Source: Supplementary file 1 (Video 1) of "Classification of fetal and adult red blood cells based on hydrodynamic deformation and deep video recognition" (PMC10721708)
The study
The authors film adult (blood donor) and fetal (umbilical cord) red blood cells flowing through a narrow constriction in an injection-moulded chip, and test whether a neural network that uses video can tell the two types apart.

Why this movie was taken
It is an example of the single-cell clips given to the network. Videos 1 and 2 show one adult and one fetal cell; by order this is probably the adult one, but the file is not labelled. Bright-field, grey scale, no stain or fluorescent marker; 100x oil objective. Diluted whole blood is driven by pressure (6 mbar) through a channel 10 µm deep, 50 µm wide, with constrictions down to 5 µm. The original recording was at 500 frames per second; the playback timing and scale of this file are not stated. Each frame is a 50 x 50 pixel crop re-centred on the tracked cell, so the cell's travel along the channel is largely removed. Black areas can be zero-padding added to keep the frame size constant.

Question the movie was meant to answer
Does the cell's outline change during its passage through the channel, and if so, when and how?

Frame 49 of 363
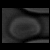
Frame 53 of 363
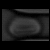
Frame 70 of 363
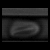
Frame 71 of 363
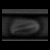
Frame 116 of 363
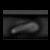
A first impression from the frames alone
The club grows out of the central crease while the flanks fade in place, which looks more like a fold than a simple roll. Seen: two dim streaks and a lighter band appear in the dimple at about frames 52-53. The band sharpens into a slanting ridge by frame 70, then thickens and brightens into the club's main axis by about frame 93. The flanks mostly fade where they are instead of moving steadily inward, and the flank away from the lasting faint band merges into the nose. Known: a rigid disc rolling edge-on should show its two outer margins converging. Inference: the disc probably buckled lengthwise on entry and the crease seeded the later shape, with one wing absorbed and the other left as a thin sheet. This would be a delayed folding event, mostly finished within about 0.05 s at 500 frames/s, after the walls had stopped converging. A change in focal height could mimic part of it.

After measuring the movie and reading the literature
Squeezed red cell probably tips towards its edge
In one filmed red blood cell squeezed into a narrow channel, a face-on disc becomes a thin club in about a twentieth of a second; tipping towards its edge is the simplest explanation, but one view cannot rule out that it also bent.

The test that would settle this, a second view or depth imaging, cannot be run on these files. What follows rests on 1 cell of 2 filmed, and the other cell does not repeat the sequence.

A face-on, dimpled red cell enters a throat 5 µm wide and 10 µm deep and becomes a slanting club. The first reader saw a crease growing out of the dimple while the flanks faded where they were, and took this as a sign of folding over rolling.

The crease is real. It appears around frames 53-58 and brightens with time constants of 13-24 frames (about 26-48 ms if the file keeps the 500 fps pacing), once the walls are parallel. The microscope did not refocus, as wall edges stay equally sharp. The projection shrinks from about 590 px to 206 px.

The flanks are only half as described. In wall-registered kymographs the lower flank moves steadily inward and merges with the ridge, while the upper flank fades and drifts slightly outward. The two dark streaks beside the crease move apart.

The proposed test, converging margins for roll and fading margins for fold, does not hold. In simulated bright-field images a tilting disc whose width re-expands into the depth itself makes a light band inside the dimple, one flank fading nearly in place and the other converging. So the pattern is no evidence for a fold over a roll.

Whole-image fits to 17 frames give 0.780 for tilt, 0.788 for fold plus tilt, 0.741 for one wing hinging down, and 0.50-0.56 for symmetric folds, a wing hinging up and a focus change. Against my reading: all fits are worse than in synthetic controls (about 0.90), the fitted tilt spans only 52-68 degrees, fold plus tilt is marginally best, and the controls separate close models by only 0.02-0.04. One-dimensional fits did not discriminate at all. Tilt as a main part of the motion is therefore likely (about 0.7) but inferred, and bending is not excluded. The narrow shape persists after exit, but folded cells can also relax slowly.

In Video 2 a bar-and-bowl view is present upstream and opens inside the throat (by eye).

The source paper does not report the event: Fig. 3 stops at entry, and the Discussion says only that some deformation may be hidden in projection. Tilting is already recognised; one study made its channel shallow to suppress it (PMC13303521). What remains new is the time course of one cell. The interest is mainly as a caution that in such videos a change of view may be mistaken for deformation.

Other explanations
1. One-sided fold (one wing hinging down, the reader's idea), about 0.2. For: 1-D fit 0.92, 2-D fit 0.741, upper flank does fade nearly in place. Against: 2-D fit below both tilt models, by a margin not much larger than the controls resolve; not needed to explain the flanks. Hinging up fits worse (0.520).
2. Fold plus tilt: 2-D fit 0.788, indistinguishable from tilt alone; counted within the best explanation.
3. Symmetric lengthwise fold without tilt, about 0.03. For: it would narrow the cell. Against: simulated folds of either sign stay mirror-symmetric with no off-centre ridge; fits 0.37-0.44 in 1-D, 0.50-0.52 in 2-D.
4. Height change of a still-flat cell, about 0.03. For: the 1-D focus sweep fits at 0.91. Against: 2-D fit 0.557, flat-disc images are symmetric, and the outline at frame 247 is small, 206 against about 590 px.
5. Ordinary slipper deformation without reorientation, about 0.04. For: the club resembles a slipper. Not simulated, so not tested.
Persistence after exit (minor axis 9.6 px at frame 240, 9.2 at 316) does not decide: folded cells can take from about 0.3 s to seconds to relax (PMC8303182).

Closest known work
Nearest: PMC13303521 (passages opened): red cells in a 3 µm constriction; says vertical tilting was suppressed by making the channel 3.6 µm deep. Same: tilting is a recognised behaviour in such channels. Differs: prevented, and not followed in time in the passages read. Left as new: only a time course of one cell, whose tilt is inferred.
PMC10994673 (passages opened): shapes in rectangular channels 8-15 µm; channel aspect ratio relative to the viewing direction affects how a cell is classified; cites rolling and tumbling. Differs: wider channels; stable and dynamic shapes in steady flow, not entry into a throat.
PMC6470855 (passages opened): cell in a narrow rectangular channel settling into an asymmetric slipper. Differs: no face-on to edge-on change in the passages read.
PMC8303182 (passages opened): highly folded cells in obstacle arrays and their relaxation. Differs: folds from repeated shear.
PMC7303906, PMC12388591 (passages opened): constriction exit and recovery; no matching sequence in the passages read.

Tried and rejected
Whole-microscope focus drift: rejected because wall sharpness is stable. Net brightness sum as a volume measure: dropped, since halo and wall shading dominate. One-dimensional profile fitting as a discriminator: rejected, since tilt (0.924, 0.937), fold+tilt (0.925), one-wing fold down (0.921) and flat-disc focus sweep (0.909) score alike; unordered tilt fits also jumped non-monotonically (3, 10, 10, 10, 7...). Two-dimensional fitting disfavours focus sweep and symmetric folds but not fold plus tilt, and only weakly the one-wing fold; no tilt angle is claimed. Earlier by-eye argument that a one-wing fold looks unlike the club: withdrawn, since its 2-D fit is 0.741. Persistence after exit as proof against folding: rejected. Area inside the halo failed after frame 247 because the halo was not closed.

